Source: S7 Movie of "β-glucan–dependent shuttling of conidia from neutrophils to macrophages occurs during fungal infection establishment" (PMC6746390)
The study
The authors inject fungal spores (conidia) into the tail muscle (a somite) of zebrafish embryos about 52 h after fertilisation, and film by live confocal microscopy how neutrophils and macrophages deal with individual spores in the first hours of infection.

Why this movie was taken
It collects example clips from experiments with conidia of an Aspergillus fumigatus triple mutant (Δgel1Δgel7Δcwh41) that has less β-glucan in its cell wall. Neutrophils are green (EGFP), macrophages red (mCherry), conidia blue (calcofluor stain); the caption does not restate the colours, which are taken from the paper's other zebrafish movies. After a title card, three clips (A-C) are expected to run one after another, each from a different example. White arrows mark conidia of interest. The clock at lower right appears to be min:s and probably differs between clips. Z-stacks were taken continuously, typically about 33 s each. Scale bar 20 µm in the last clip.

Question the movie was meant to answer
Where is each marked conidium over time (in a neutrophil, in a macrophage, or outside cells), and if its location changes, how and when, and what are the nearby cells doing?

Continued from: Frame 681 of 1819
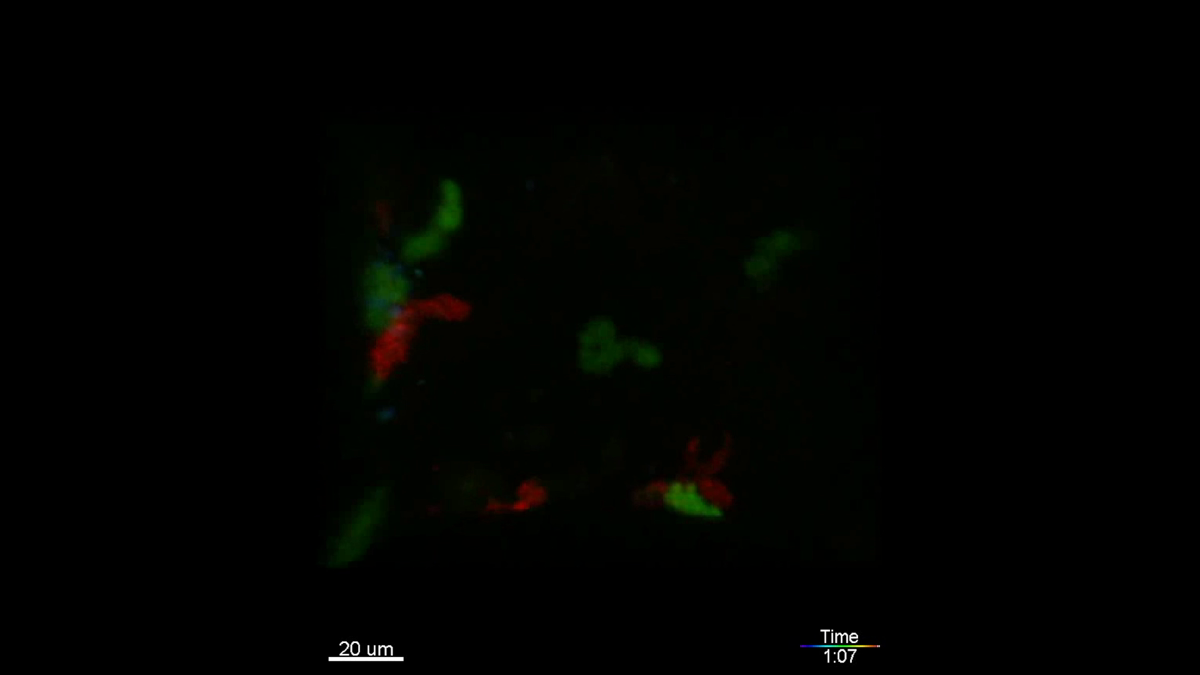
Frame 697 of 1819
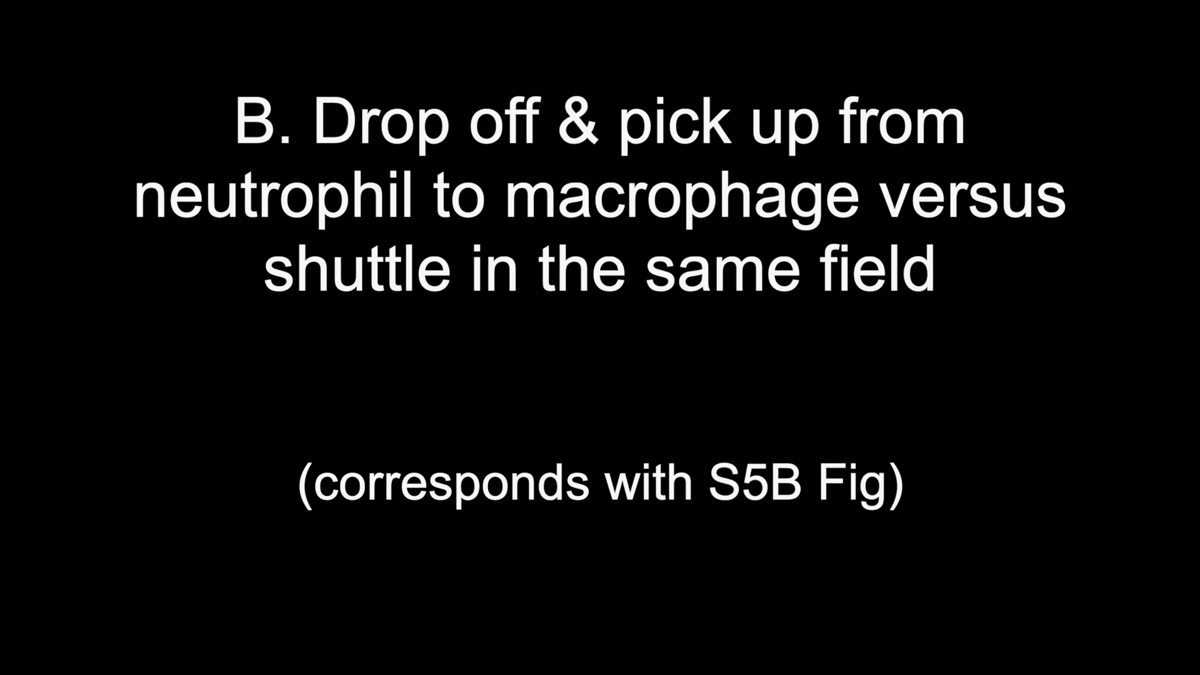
Neutrophils are now announced as donors and macrophages as recipients, with one conidium passed by drop-off and pick-up and another by direct shuttle in the same field. This is the authors' reading; no cells of the second clip are visible yet, and the first clip ended at 1:07 without a further transfer.

Seeing both routes in one field would mean that they can coexist in the same tissue and infection. Here EGFP and mCherry distinguish donor from recipient, which clip A could not do. A shuttled conidium should pass while the two cells touch, perhaps through a tethered contact, with no bare interval, whereas a dropped one should lie free after the neutrophil leaves until a macrophage reaches it. EGFP carried into the macrophage would instead suggest that it took donor material too. A free interval shorter than one stack could still mimic shuttling.

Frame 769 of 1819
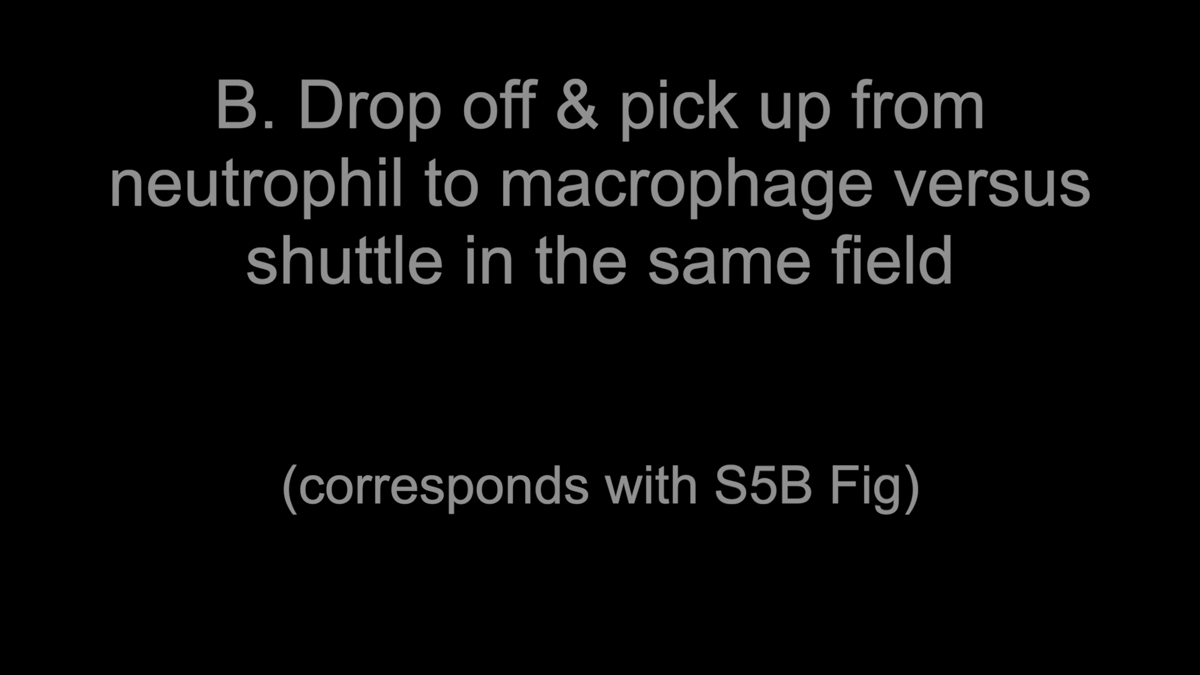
The neutrophils, macrophages and conidia of the second clip are still hidden behind its title card, which is only now fading, so no biological time has passed and neither the drop-off nor the shuttle has been shown.

The first clip does sharpen what to look for. There, neutrophils held conidia at the trailing tip before leaving them behind, while the nearby macrophage took neither marked spore. If rear positioning also precedes transfer here, drop-off and shuttling might share a first step in the donor and differ only in whether a macrophage is already touching that tail when the spore comes free. That is a guess. It would be weakened if the shuttled conidium passed from the neutrophil's front or cell body, or if a macrophage touched a loaded tail and the spore was still left bare.

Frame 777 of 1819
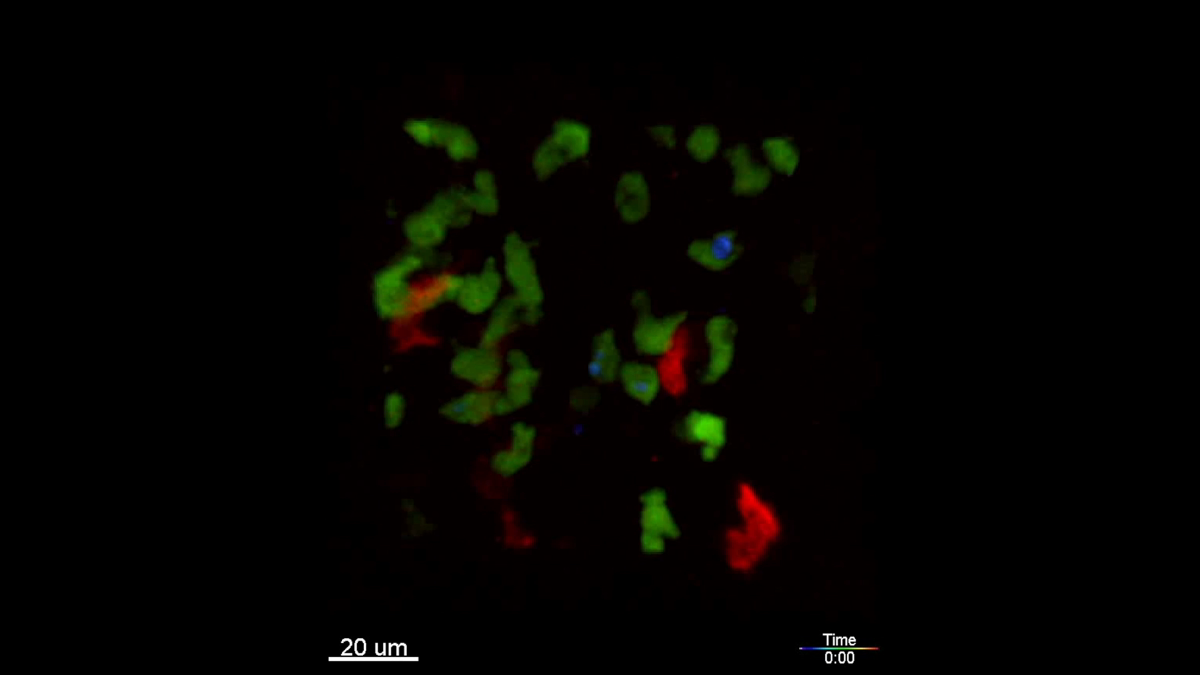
Neutrophils already hold most of the visible conidia when the second clip opens at 0:00, so here uptake came before filming. Calcofluor overlies about four of some two dozen EGFP cells, while the few macrophages show no clear spore. The crowd of mostly empty neutrophils suggests recruitment by wound or inflammatory signals, probably including relayed chemoattractants, rather than by each cell's own contact with a conidium.

One loaded neutrophil lies within about 2 µm of an mCherry macrophage, with its spore inside the cell outline. This pair is well placed for a shuttle, but nearness in projection does not prove contact. Its neighbour, about 10 µm further away, carries calcofluor at its edge, where a spore could be either in a phagosome or on the surface. A larger calcofluor patch in another neutrophil, 4-6 µm across, may be several conidia. One faint spot lies apparently free. Nothing is marked yet, so which conidia will transfer is unknown.

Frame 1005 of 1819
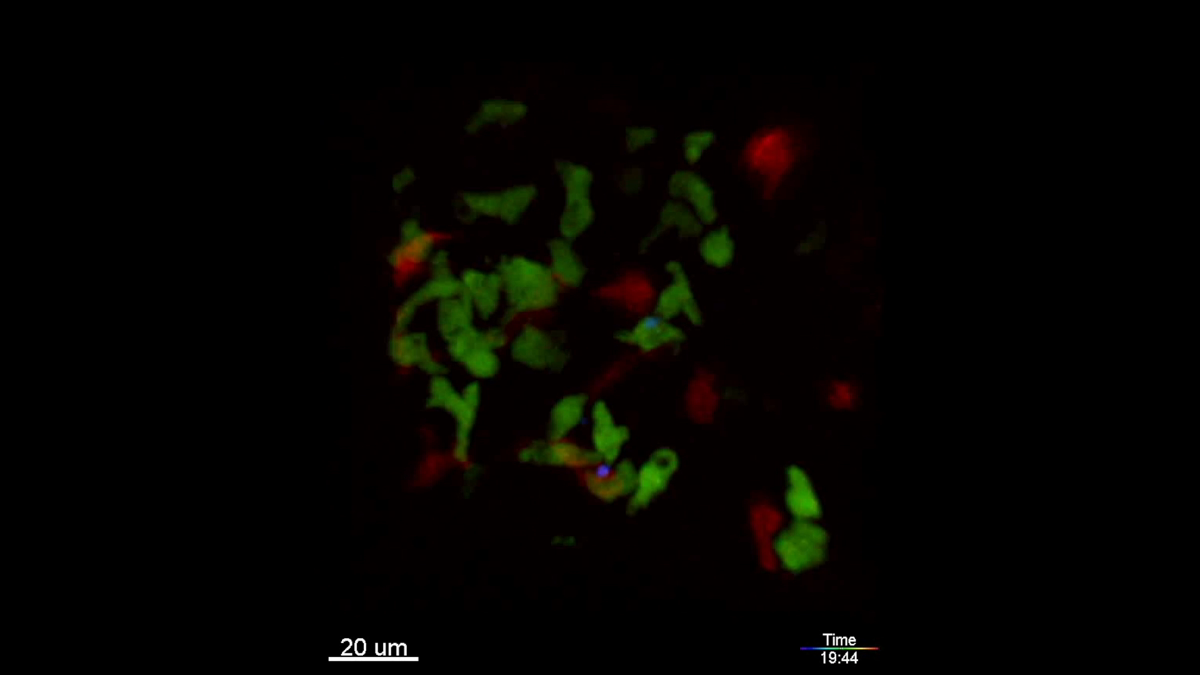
A neutrophil drops a conidium and a macrophage then takes it up. At 9:52 the spore projects from the tip of a neutrophil whose body overlaps the macrophage. At 10:26, one 33 s stack later on a min:s clock, it sits just beyond the end of a thin EGFP tail, and from 10:59 it lies clear of every cell while nearby neutrophils look intact. Lysis is therefore unlikely, and peripheral cargo again precedes release, although a phagosome opening and surface shedding look alike here.

The macrophage reaches the spore at 14:16, after it has been free for about 4 min. At 15:54, labelled uptake, mCherry begins to enclose it, and by about 17 min it surrounds most of the spore. The spore moved only 2-3 µm before contact, so the macrophage came to it, perhaps drawn by fungal wall signals. Passing neutrophils overlap the macrophage at times, but it was clear of EGFP at 15:54, which argues against it having engulfed the donor.

Earlier, another exchange probably took place unmarked. At 2:44 the spore of the edge-loaded neutrophil lies at the tip of that cell's departing tail, against its loaded neighbour, and at 3:17 it is within the neighbour's EGFP. These two spores then mingle, so which of them was dropped at 10:26 is uncertain.

A faint, apparently free spot stays nearly still throughout despite neutrophils passing. No marked shuttle is evident yet.

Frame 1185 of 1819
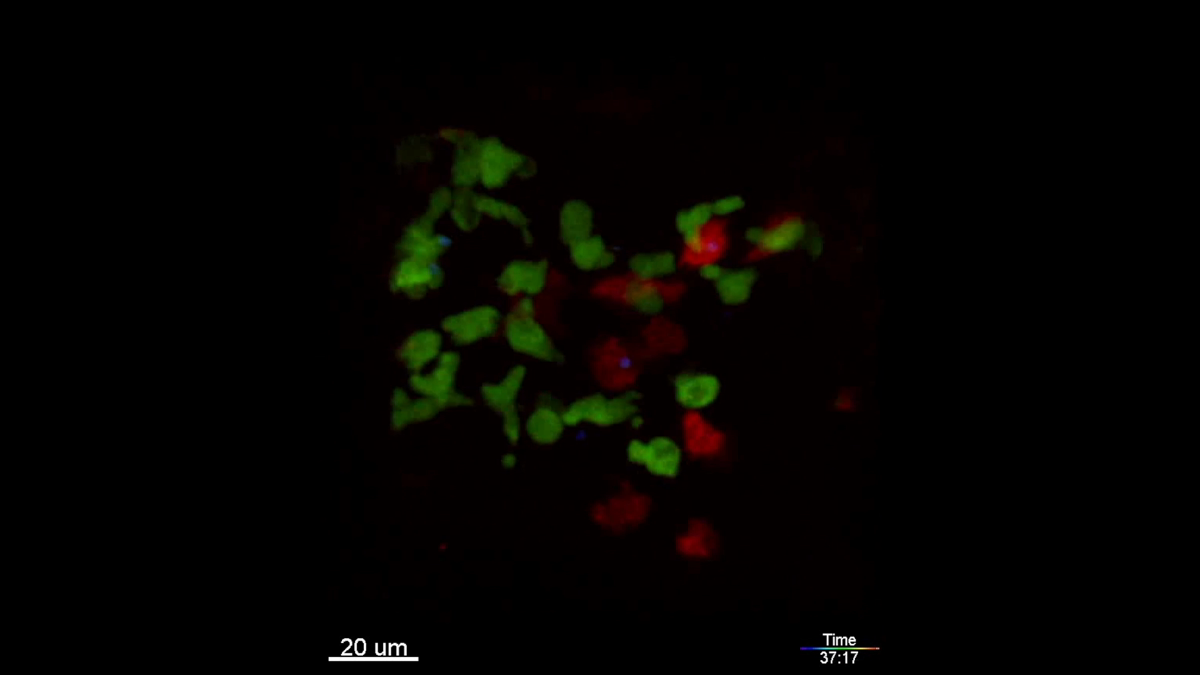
A neutrophil hands a conidium directly to a second macrophage. The donor is the loaded neutrophil seen about 20 µm away at 23:02, and it can be followed stack by stack. At 25:46 it meets the macrophage, which had crawled in from the periphery. At 26:19 its body overlaps the macrophage while the spore trails at its rear tip. At 26:52, labelled shuttle, the spore sits between the macrophage's edge and the neutrophil's narrow tail. By 27:25 it lies inside the mCherry outline, so no bare interval is seen, although one shorter than a stack could be missed. It then shifts back and forth by about 8-11 µm with this macrophage through 37:17, which confirms uptake. Nearby neutrophils look intact and almost no EGFP remains around the spore inside the macrophage, arguing against engulfment of the donor. Trailing cargo again precedes transfer, supporting a shared first step with drop-off.

The macrophage that took the dropped conidium carried it some 20 µm by 23:02 and then settled, so that spore was truly taken up. The faint spot stays put and bare again at 37:17 after neutrophil contact, so contact alone does not ensure uptake.

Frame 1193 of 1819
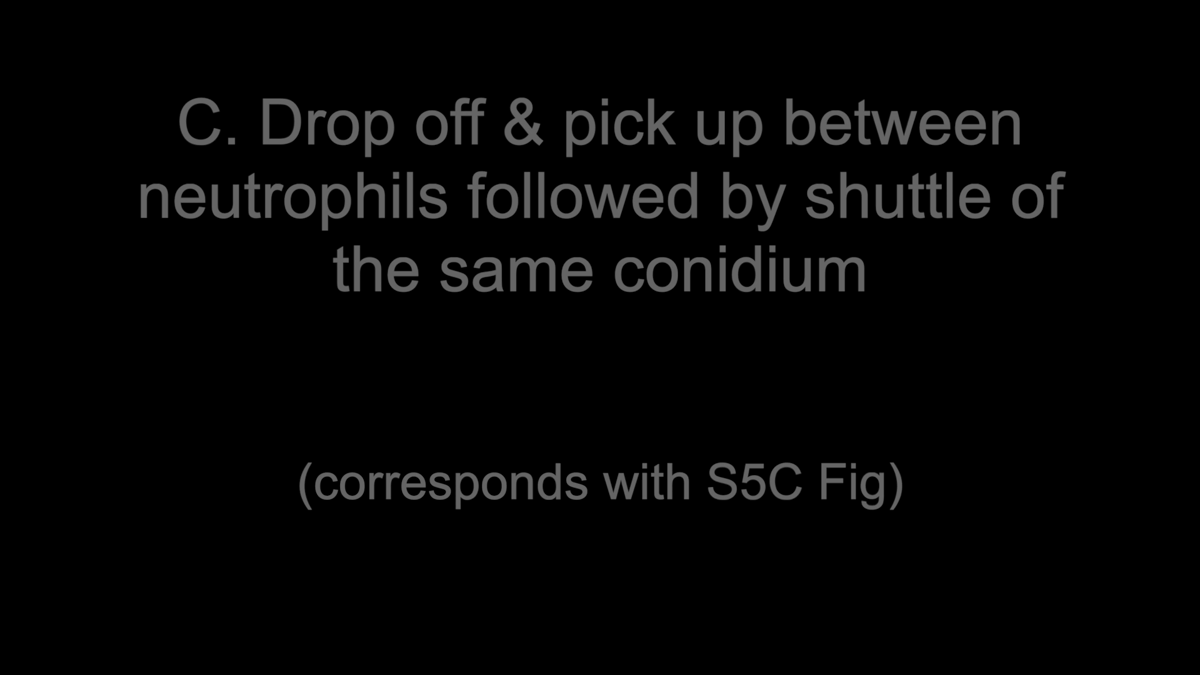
Neutrophils are announced as passing one conidium between themselves by drop-off and pick-up, after which the same conidium is shuttled. This is again the authors' reading, as no cells of the third clip are in view. The shuttle's recipient is not named, but is probably a macrophage, as in the second clip, which ended at 37:17 with both macrophages still holding their conidia.

Such a sequence would put one spore through at least three phagocytes, and would mean that the route is not fixed by the individual spore. It would point instead to the circumstances at release, such as whether a recipient already touches the donor, which fits the shared-first-step guess without proving it. Path tracking must again separate the two EGFP neutrophils, whereas mCherry should identify a macrophage recipient. The test is a bare interval at the first transfer, and cell-cell contact with no bare interval at the second.

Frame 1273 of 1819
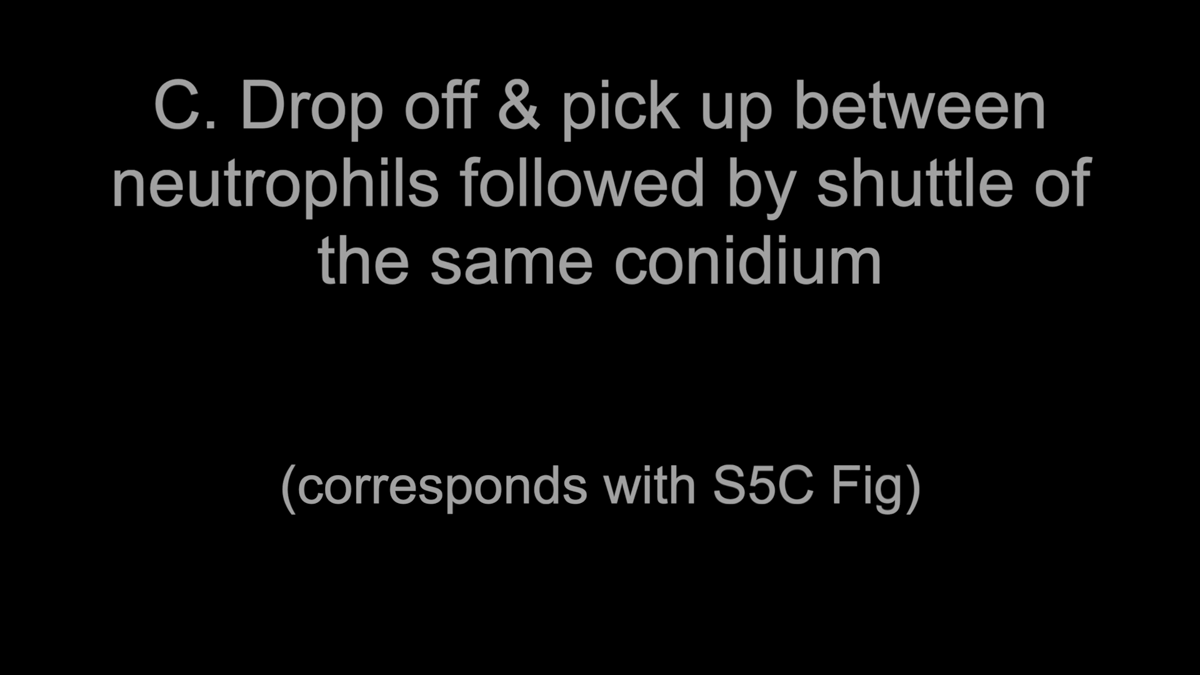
The neutrophils, macrophages and conidium of the third clip are still hidden behind its title card, which is only now fading, so no biological time has passed and neither transfer has been shown.

One point from the earlier clips bears on what follows. A conidium dropped by a neutrophil was later accepted by another neutrophil in the first clip and by a macrophage in the second, so release did not leave the spore unattractive to phagocytes, although some bare spores were touched and left. If this conidium is dropped, collected and then shuttled, its repeated release could reflect weak retention of this low β-glucan spore, a general habit of neutrophils, or simply crowding that offers many recipients. Those are guesses, and without wild-type conidia these clips cannot separate them. It also remains to be seen whether the second donor, like the earlier ones, holds the spore at its periphery before passing it on.

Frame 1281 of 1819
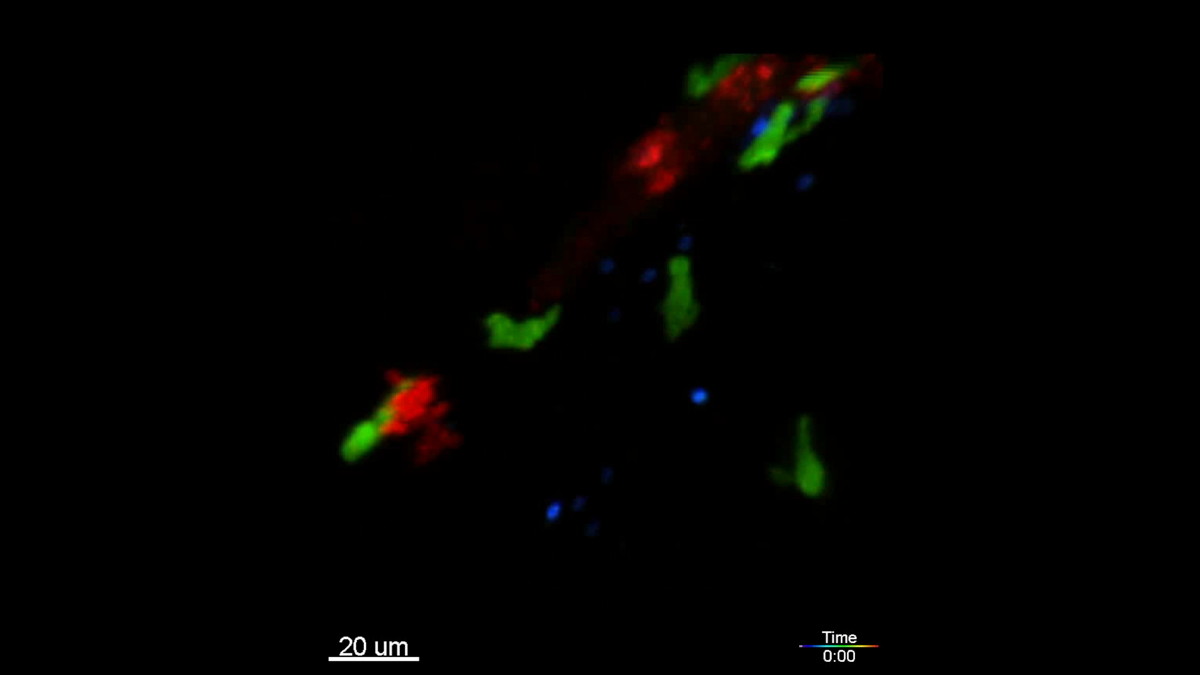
Most conidia start this clip outside phagocytes, unlike the second clip, where neutrophils already held most of them. About a dozen calcofluor spots are scattered through the tissue at 0:00, and most lie clear of EGFP and mCherry. Many are dim, probably because they lie deeper or stained less, which says nothing about viability.

The likeliest loaded cell is a neutrophil near the macrophages at the edge of the imaged area, with a bright spore against its flank, although attachment or overlap would look the same. Another, more central neutrophil has a faint spore about 3 µm beyond its narrow end, so it could be approaching that spore or leaving it. At least two other neutrophils carry no visible cargo.

One neutrophil overlaps a ragged-edged macrophage, with no clear spore in either. If they do touch, such contact occurs without cargo to pass, so contact alone cannot identify a shuttle. No spore is marked yet, so its starting host is unknown.

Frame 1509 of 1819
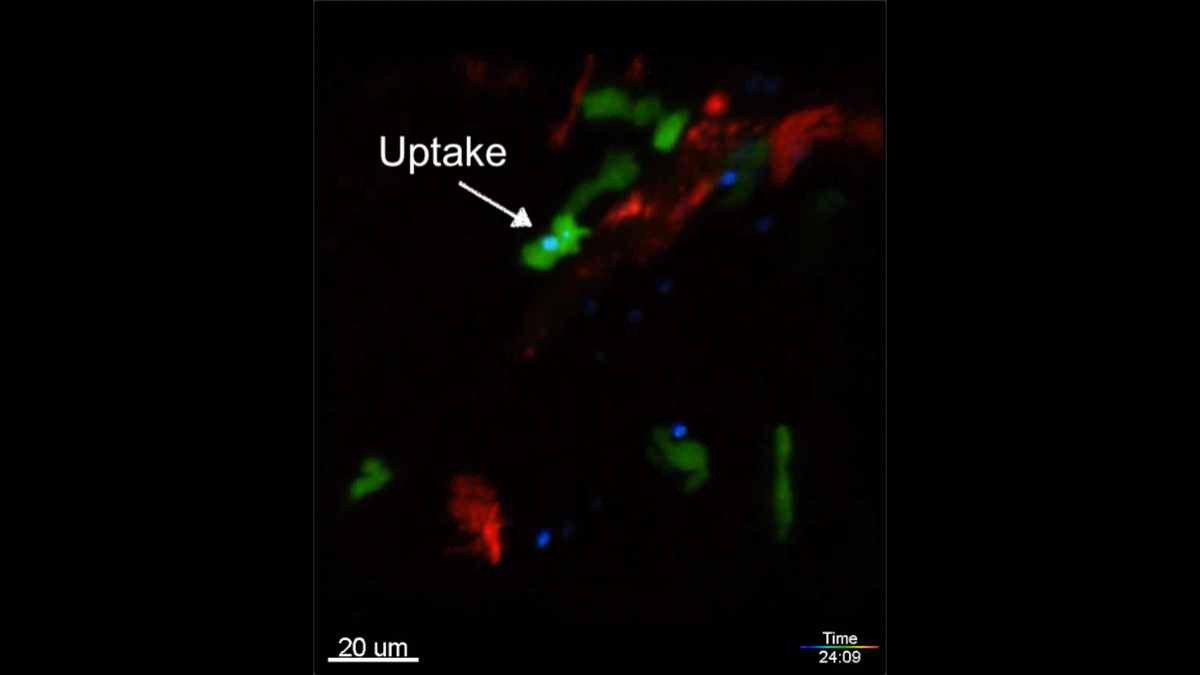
A neutrophil carries a conidium and releases it, and a different neutrophil takes it up. From about 2:11 the spore lies in a neutrophil near the macrophages, and by 14:15 it has travelled about 35 µm at the cell's trailing edge. At 16:27, labelled drop-off, it projects bare beside that cell, now a small, dim EGFP profile. The release is not clean: a dim neutrophil, probably the donor itself, stays against the spore, cups it again from 19:45, and only crawls away at about 22:29, leaving it bare for one stack. Through all this the spore shifts only 3-4 µm, as a passive particle would. At 23:02 a brighter neutrophil touches it, and at 23:36 it sits within that cell's EGFP. This cell was already in view apart from the donor at 16:27 and approached from another side, so the donor did not simply recover its cargo. At 24:09 a smaller calcofluor spot lies in the same outline. No cell visibly lyses, and macrophages nearby do not take the spore.

The central bare spore is touched at 4:56, 16:27 and 24:09 yet moves only with the tissue, so contact still does not ensure uptake. The spore at a neutrophil's flank at 0:00 also shifts only with the drifting tissue as neutrophils come and go, so that neutrophil probably just overlapped it.

